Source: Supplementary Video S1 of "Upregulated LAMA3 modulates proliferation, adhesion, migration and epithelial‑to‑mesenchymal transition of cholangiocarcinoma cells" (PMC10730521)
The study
The authors examine the laminin genes, which encode extracellular matrix proteins, in cholangiocarcinoma (bile duct cancer). They knock down one of them, LAMA3 (laminin α3 chain), with siRNA in cultured human cancer cell lines and test what this does to cell behaviour.

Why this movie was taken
It is a representative recording from the cell-tracking migration assay in HuCCA-1, a human intrahepatic cholangiocarcinoma line. Grey-white signal on black appears to be the Hoechst nuclear stain; cell bodies are not marked. Four panels: top row, siNeg (non-targeting control siRNA); bottom row, siLAMA 3 (siRNA against LAMA3). Columns are labelled Sample A and Sample B; the paper does not say how they differ. Cells were plated in 96-well plates and imaging followed 48 h after transfection, with a 40× objective on an Operetta system, every 15 min for 12 h. The file has more distinct frames than this schedule would give, so the time per frame is unsure. No clock or scale bar is visible in the frames supplied.

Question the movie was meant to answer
How do individual HuCCA-1 cells move with control siRNA and with LAMA3 siRNA, and does their migration speed differ?

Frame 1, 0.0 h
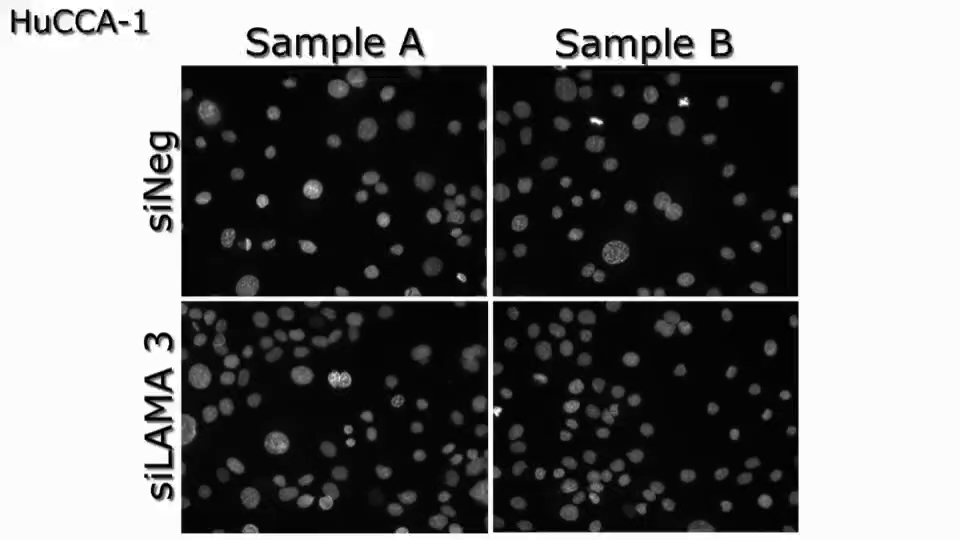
HuCCA-1 cells are bile duct carcinoma cells that crawl over their substrate by extending actin-driven protrusions, gripping the matrix through integrins and pulling the cell body forward. The LAMA3-encoded α3 chain joins β3 and γ2 in laminin-332, which in other epithelia is laid down beneath the cells and bound by integrins α3β1 and α6β4. It can either anchor a cell or support its migration, so the effect of losing it is not obvious in advance. By now, 48 h after transfection, siRNA should have lowered LAMA3, but this movie cannot show the protein or matrix already deposited. Hoechst labels DNA, so each nucleus stands in for its cell's position, while protrusions and cell contacts go unseen.

Both populations are mostly in interphase, with smooth oval nuclei, and both are still cycling: compact, intense chromatin in control Sample B looks mitotic, and two small, close nuclei in knockdown Sample A are probably recent daughters. Nuclear size varies widely, and the giant nuclei suggest polyploidy, common in cancer lines. Knockdown cells are more crowded in these fields, especially in clusters, whereas control cells have more open space. That may reflect plating or field choice, and crowding itself can restrict movement. A single frame says nothing yet about speed.

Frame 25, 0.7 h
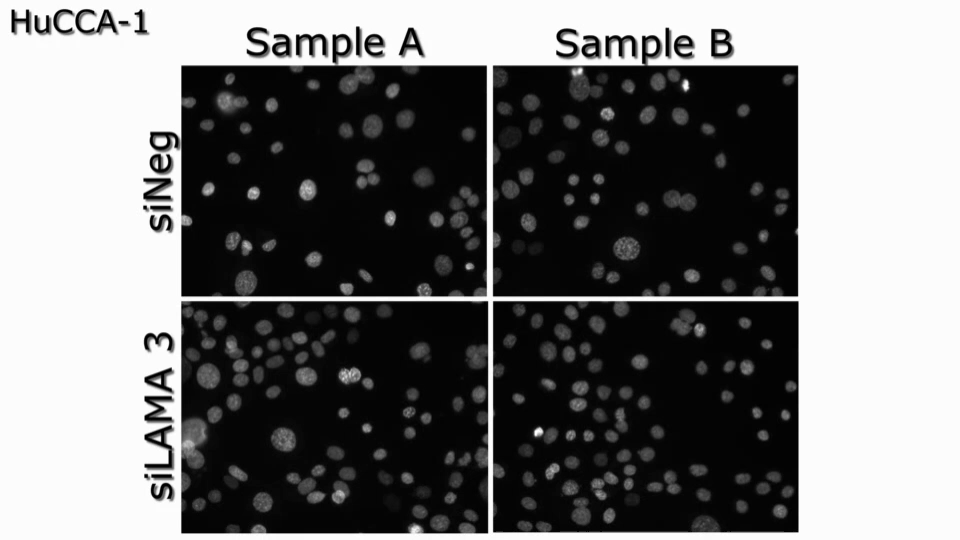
HuCCA-1 cells in both conditions are crawling individually, and neighbours differ greatly in how far they get. In the open space of control Sample A, two cells travel roughly two to three nuclear diameters in the same general direction, one of them doing most of this in the second half, while others barely move. Displacements this uneven fit cells that alternate between polarised runs and pauses, though the protrusions are unseen. Giant nuclei move little relative to their neighbours. The other three panels share a slight common drift, which must be subtracted before comparing speeds.

The close pair of small nuclei in knockdown Sample A separates, strengthening the idea that they are daughters respreading and moving apart. In control Sample B, one condensed figure stays compact, while the other regains a rounder, textured look, perhaps leaving mitosis. A compact, intense body in knockdown Sample B moves well beyond the drift; it could be mitotic or a dying, loosely attached cell. LAMA3-depleted cells clearly remain motile, but no speed difference can be judged yet.

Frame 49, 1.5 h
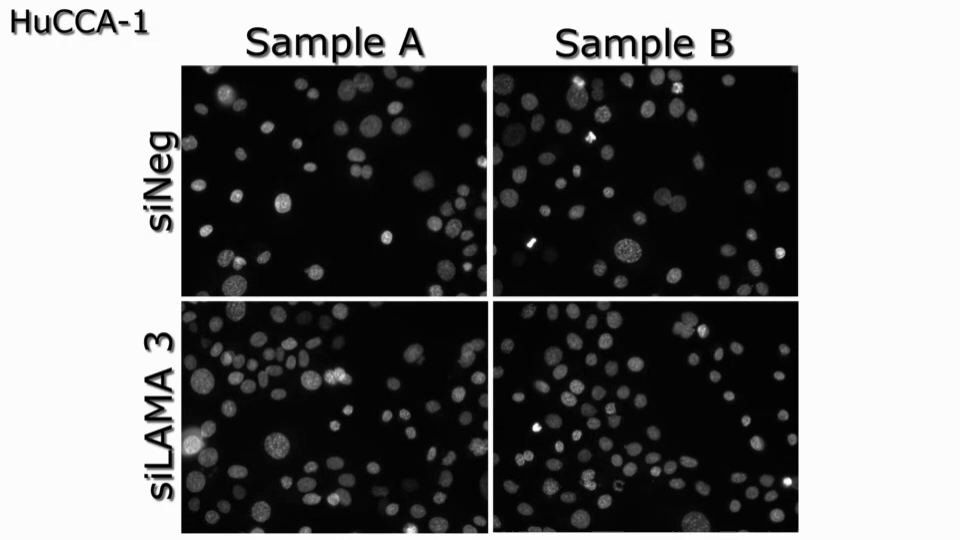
HuCCA-1 cells in both conditions are entering mitosis as well as crawling. In control Sample B, a nucleus's chromatin compacts and then forms a narrow bar that persists to the end of the interval, which fits a metaphase plate seen edge-on. Another nucleus condenses late into a three-lobed mass. The second figure that was condensed at the start takes the opposite course: its chromatin opens into a ring and then a rough, textured nucleus, with no daughters. In knockdown Sample B, a weakly stained round nucleus is replaced late by a ring of chromatin with a dark centre, as expected of prometaphase chromosomes arranged around a spindle viewed end-on. In other adherent cells, mitotic rounding remodels integrin adhesions, so such tracks should not be read as ordinary crawling.

In control Sample A, a large nucleus shifts about one diameter while a nearby cell travels the opposite way and another heads elsewhere, so these are independent paths rather than stage drift. Knockdown cells rearrange at closer quarters: a small nucleus closes on the bright doublet in Sample A until they overlap, suggesting contact or one cell riding over another. The compact body in knockdown Sample B now hardly moves and shows no division, leaving death or prolonged mitosis possible.

Each image is held on screen and then replaced by one about 15 min later, so only changes between images carry information on movement. A LAMA3 effect on speed remains unresolved.

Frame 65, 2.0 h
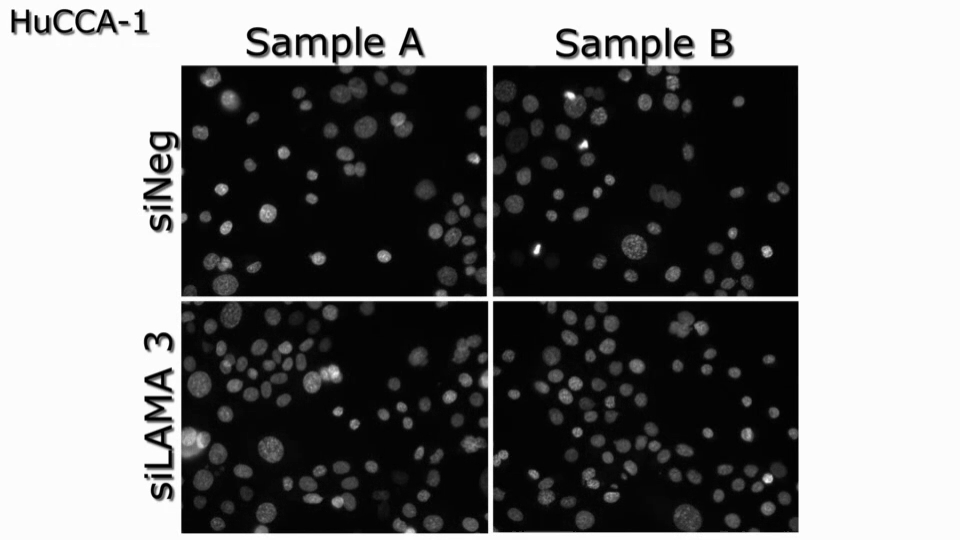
A LAMA3-depleted HuCCA-1 cell completes chromosome segregation. In knockdown Sample B, the weakly stained ring of chromatin narrows into a short, thin metaphase plate, and in the next image two small separate bars lie on either side of where it stood, which is anaphase or telophase. The step from plate to separated sets takes about 15 min, so this cell satisfied its spindle checkpoint without delay. By contrast, the metaphase-like cell in control Sample B still holds its narrow, much brighter bar and has only tilted slightly, so chromosome attachment or alignment is probably unfinished there.

HuCCA-1 control cells keep crawling on independent headings through open space. In control Sample A, a group of small cells travels in roughly the same direction, two of them covering about two nuclear diameters, while a larger cell migrates about one diameter along another path and the giant nuclei barely shift. Another cell closes on its neighbour until their nuclei overlap, suggesting contact or one body riding over the other.

In knockdown Sample B, the compact body jumps more than two nuclear diameters between successive images and is then lost at the field's edge. A leap that abrupt favours a loosely attached, probably dying cell over prolonged mitosis, and it should not count as migration. Most LAMA3-depleted neighbours move modestly here, but crowding confounds any comparison with the roomier control.

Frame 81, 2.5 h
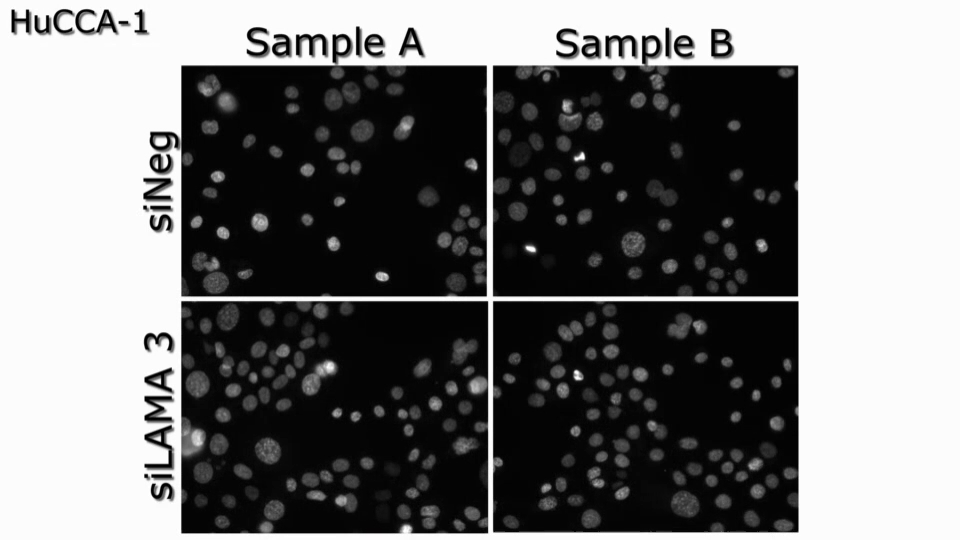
HuCCA-1 cells finish mitosis in two different ways. In knockdown Sample B, the two separated chromosome sets spread into a pair of small, dim daughter nuclei that lie side by side, so this cell has divided. Near the opposite border of the same field, a compact, intense nucleus relaxes into a single coarse, textured one without daughters. In control Sample B, the metaphase-like plate swings by tens of degrees without separating, probably reflecting rotation of the spindle or the whole rounded cell, and the other condensed figure becomes bow-tie shaped without clear daughter sets. Two control nuclei now look crescent-shaped beside compact bodies. One enters with its body lying in a dark space, suggesting cell-in-cell engulfment; the other is a giant nucleus dented by condensed, probably mitotic, chromatin that has pressed against it since earlier images. Hoechst alone cannot prove either reading.

Control cells are making persistent, independent runs through open space. In Sample A, small cells travel about one to three nuclear diameters, several keeping nearly the same heading through both steps, even though those headings diverge. The overlapping pair swaps sides, with the brighter nucleus emerging beyond its neighbour, which favours one cell riding over another.

LAMA3-depleted cells mostly shift modestly within crowded neighbourhoods. Another compact, intense body appears in Sample B from a nucleus that looked interphase one image earlier, consistent with mitotic entry or death. No knockdown effect on speed is established.

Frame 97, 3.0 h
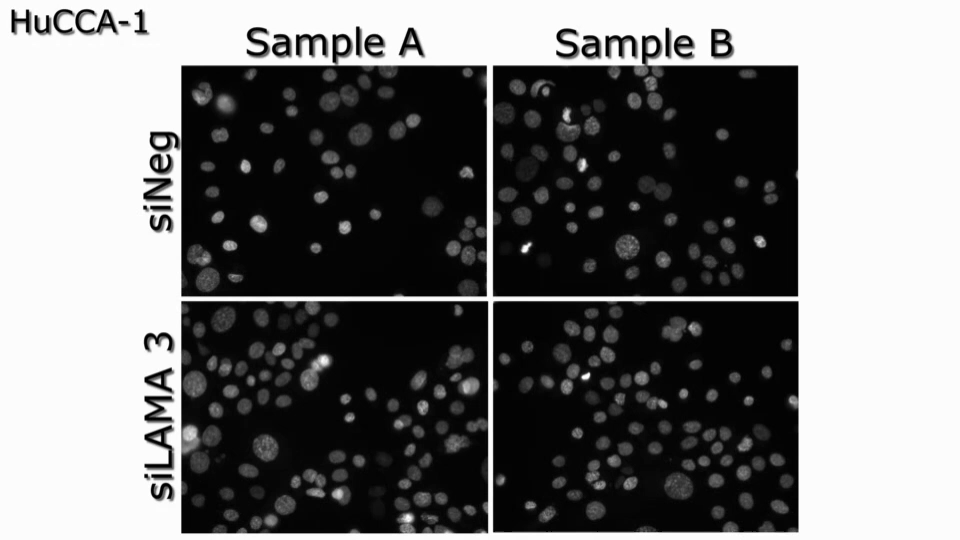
HuCCA-1 control cells in Sample A continue to crawl in separate directions, several covering one to three nuclear diameters through open space. The overlapping pair now lies side by side with both nuclei distinct, so the crossing was temporary, more consistent with one cell passing over the other than with lasting adhesion. Most control Sample B cells advance less, so variation within the control could obscure any siRNA effect.

In control Sample B, the long-held metaphase-like plate turns and looks two-lobed, perhaps entering anaphase, although separated chromosome sets are not resolved. The bow-tie figure becomes an elongated body without clear daughters. One crescent nucleus now curves around a compact body within a dark space, strengthening the case for cell-in-cell engulfment.

LAMA3-depleted cells also rearrange: two small Sample A nuclei swing around each other while others overlap. A giant nucleus in Sample B shifts about half its own diameter, so giant cells are not uniformly sluggish.

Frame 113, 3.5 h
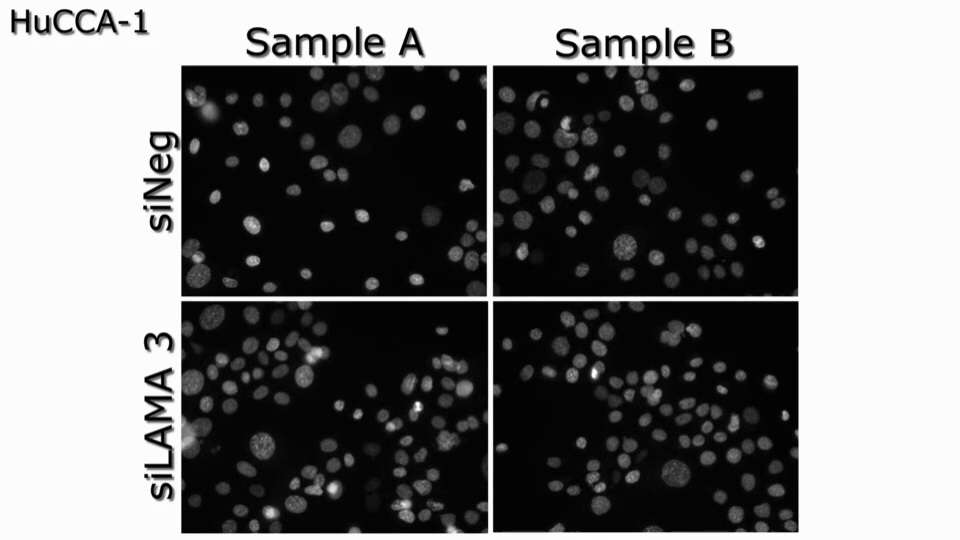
HuCCA-1 cells are leaving mitosis in the control without dividing. In Sample B, the long-held plate collapses into one rounded mass and then a single broad, rough-edged nucleus, and the bow-tie figure likewise loosens into one dimmer, textured nucleus. Neither shows a second chromosome set in any image, so the possible anaphase I raised earlier is not supported. The plate had persisted for about 2 h, far longer than the knockdown cell that segregated its chromosomes within a single 15 min step. Mitotic slippage after a prolonged checkpoint arrest would produce polyploid nuclei like the giant ones here. Separation followed by rapid re-fusion between images is possible but less likely, and dye plus light can itself disturb mitosis: strong illumination prolongs mitosis and delays chromosome alignment in other human cells (PMC10620154).

Sample A control cells still fan out on divergent headings, typically one to two nuclear diameters, while others enter from outside the field and one touching pair separates.

LAMA3-depleted cells move well when they have room: a small Sample A nucleus travels more than a diameter into the gap between clusters, mostly in the second step, and an overlapping group nearby spreads apart. That supports crowding as a limit on their movement. Another nucleus there has become compact and intense, either entering mitosis or dying.

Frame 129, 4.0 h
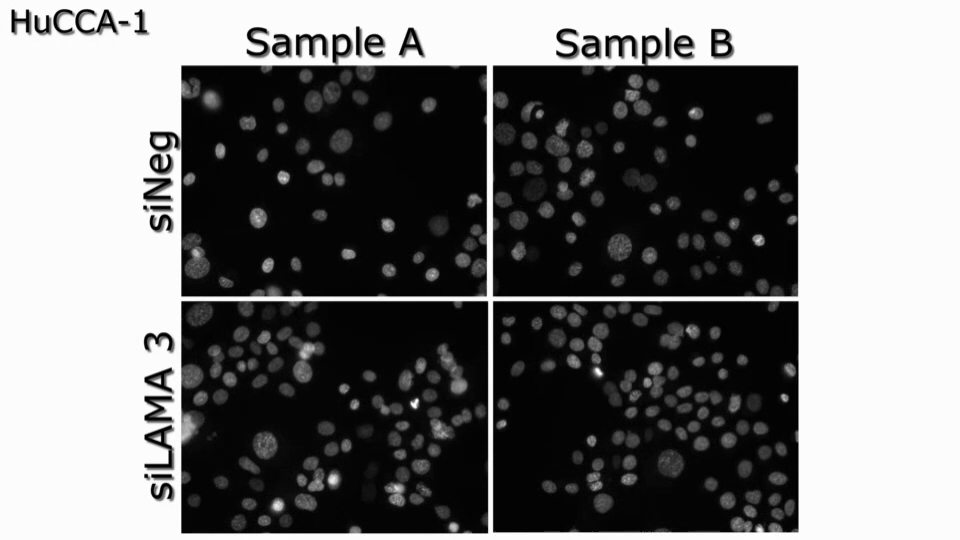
HuCCA-1 control cells are sustaining directed runs. In Sample A, several small cells cover roughly two nuclear diameters on nearly parallel headings while one moves the opposite way and a touching pair stays put, so this is migration rather than field drift. Each keeps much the same heading through both steps, implying stable front-rear polarity.

LAMA3-depleted cells can do this too: a lone cell in Sample A's open space travels toward the border and leaves the field. Nearby, the cluster's edge draws out into a column toward free space. In both knockdown fields the clustered nuclei shift the same way by about half a diameter while large reference nuclei hardly move, so the sheets themselves are advancing together.

The compact chromatin in Sample A changes from two lobes to a V or heart shape. A multipolar spindle could produce this, but so could apoptotic fragmentation. In knockdown Sample B, the intense body narrows into a bar, favouring a metaphase plate over death.

In control Sample B, the condensed chromatin that had dented a giant nucleus loosens into one dimmer, textured nucleus, and the giant rounds up. The dent therefore came from a neighbour that was probably rounded in mitosis, and that cell too leaves without visible daughters. The other crescent persists, so engulfment remains plausible only for that cell.

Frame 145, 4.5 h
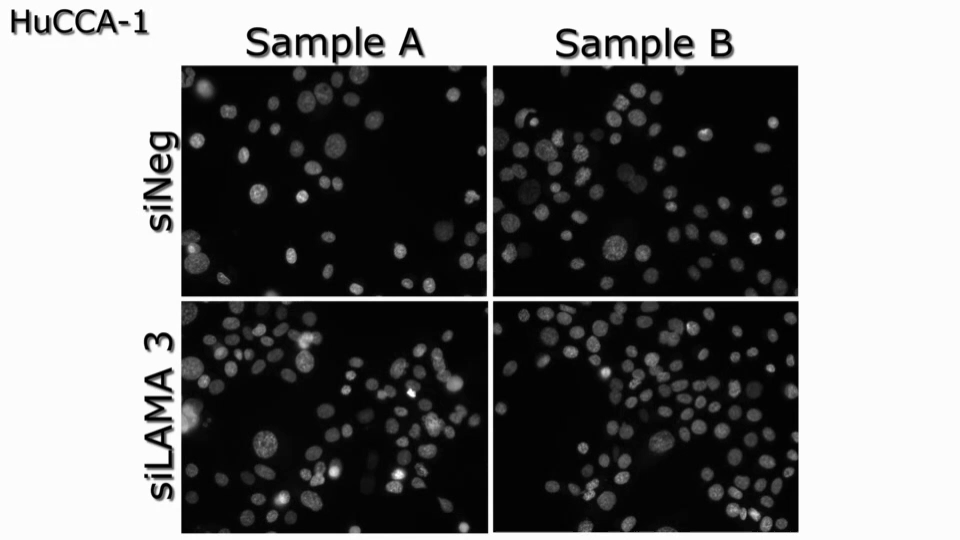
HuCCA-1 control cells in Sample A keep up their directed runs: several small cells travel about one to two nuclear diameters toward the same border, while a large nucleus moves more than a diameter the opposite way and the touching pair stays put. Opposite paths this close together argue for cell-intrinsic polarity over a shared cue. Control Sample B retains its crescent nucleus around a compact body, consistent with lasting engulfment.

LAMA3-depleted cells remain motile at cluster edges. In Sample A, the leading nucleus of the column separates into free space, so its neighbour contacts are probably weak. In Sample B, the giant nucleus moves about 20 μm-scale nuclear lengths less than its own diameter in each step yet keeps one heading with the cluster, and it becomes oval, probably as its cell pulls or squeezes past neighbours.

Two small knockdown nuclei in Sample A that were round become teardrops while moving apart, each drawing its point toward the other. Facing tips suggest that both are pulled by one link, probably a chromatin bridge left from an incomplete division.

The bar-like chromatin in knockdown Sample B rounds up without clear daughters: a tilted plate, mitotic exit or death all fit. Sample A's heart-shaped chromatin turns compact but irregular, still compatible with abnormal mitosis or apoptosis. Neither outcome can be attributed to LAMA3 loss.

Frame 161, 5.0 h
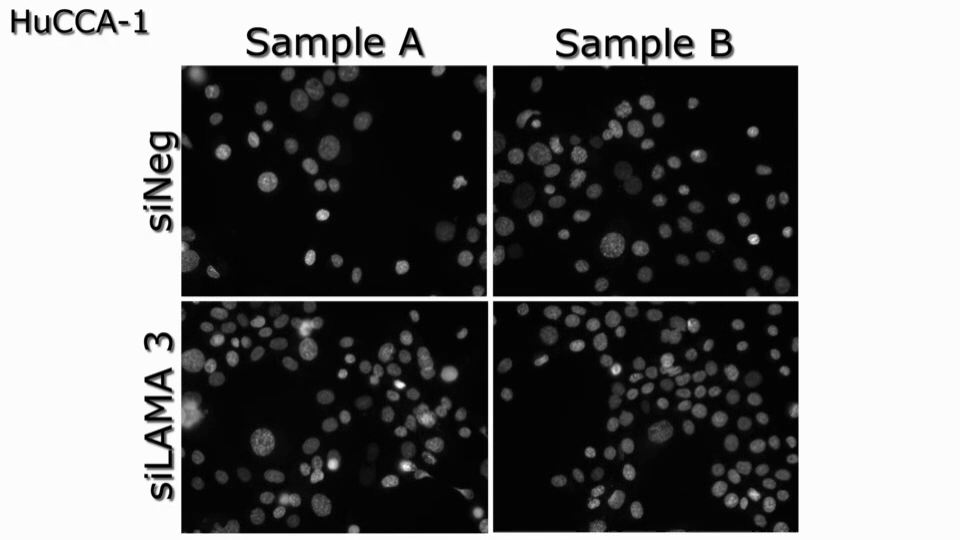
HuCCA-1 cells in both conditions are now making runs of similar reach where space permits. In knockdown Sample A, the nucleus freed from the column travels about two and a half to three diameters on a steady heading over both steps, so LAMA3 depletion does not abolish persistent polarity. In control Sample A, several small cells cover about two diameters, while another enters from the border and moves against them. A control nucleus with a strongly lobed outline, possibly from an earlier faulty mitosis, also advances more than a diameter.

The two teardrop nuclei in knockdown Sample A move farther apart, and their tails lengthen along the single line that joins them. Their Hoechst content is nearly equal, as expected of sister nuclei. In other human cells, sister nuclei joined by a chromatin bridge are under actin-dependent tension and elongate along it (PMC12528419), so a bridge stretched between two crawling cells is the best explanation. The middle of the link is too faint to see, so separate nuclei caught on some other strand remain possible. The former heart-shaped chromatin elongates but stays intense, with no daughters resolved, so death and abnormal mitosis both remain possible. Control Sample B's crescent nucleus persists.

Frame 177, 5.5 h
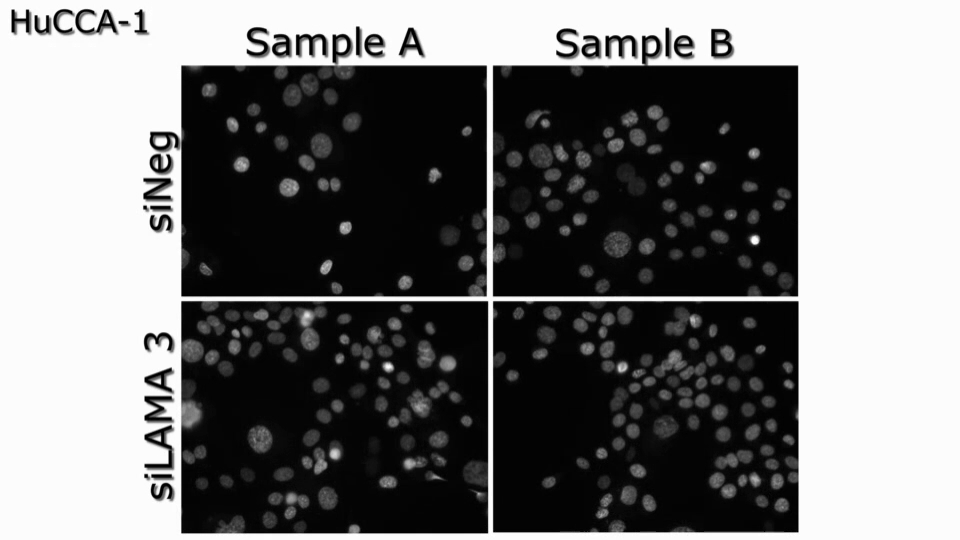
LAMA3-depleted HuCCA-1 cells in Sample A advance together. Most clustered nuclei shift about half a nuclear diameter the same way, whereas the large round nucleus left in the open gap moves only about a third as far in that direction. Stage drift would carry both equally, so most of this is collective crawling, and knockdown Sample B's cluster edges in the same direction, though there the field itself may also drift.

HuCCA-1 control cells in Sample A keep migrating on independent headings. Several small nuclei advance one to three diameters along similar paths, and a large nucleus covers about its own diameter beside them. Another cell passes in the opposite direction, and the lobed nucleus travels about two diameters, so an abnormal nucleus does not prevent migration. One small cell reverses course, so polarity is persistent but can be reset.

The two teardrop nuclei in knockdown Sample A still point at each other. The outer one reaches the border while the inner one stays with the cluster, narrowing to an intense, tapered shape without losing Hoechst signal. That favours an intact nucleus under tension over leaking DNA from a dead cell. The former heart-shaped chromatin rounds up without visible daughters. In control Sample B, a bright nucleus becomes smaller and more intense, either entering mitosis or dying.

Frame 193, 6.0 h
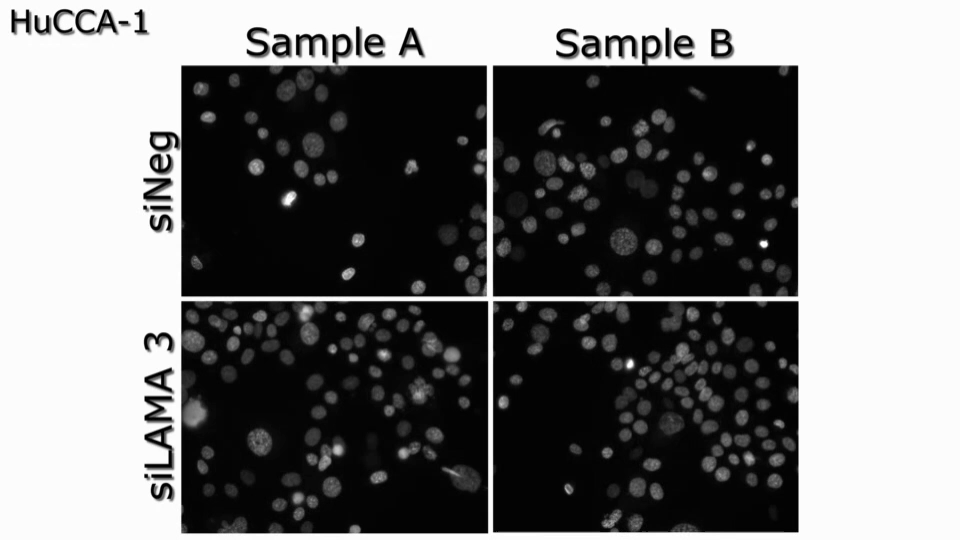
A HuCCA-1 control cell has entered mitosis. In Sample A, a large, coarsely textured nucleus becomes round and intense in the first step, then its chromatin narrows into a thick bar in the second, while the cell advances little. This ordered compaction fits prophase leading toward a metaphase plate, with condensin packing the chromosomes and the spindle aligning them; no chromosome separation is visible. Two small control cells nearby keep crawling through open space, and the lobed nucleus travels more than a diameter. In control Sample B, the nucleus that had become small and intense stays a smooth compact ball, which favours pyknosis over mitosis.

In knockdown Sample B, a lone cell moves over a diameter through open space, again showing motility without LAMA3, while an intense nucleus at the cluster edge becomes smaller and compact, either entering mitosis or dying.

In knockdown Sample A, an intense body fades and blurs without resolving daughters, so death or lifting out of focus is possible. The outer teardrop nucleus passes out of the field. The inner one loses its rounded head and narrows into a straight, bright rod that comes to lie over a giant nucleus entering from the border. An abrupt collapse of this kind fits a nucleus pulled thin, or one that has died after being stretched.

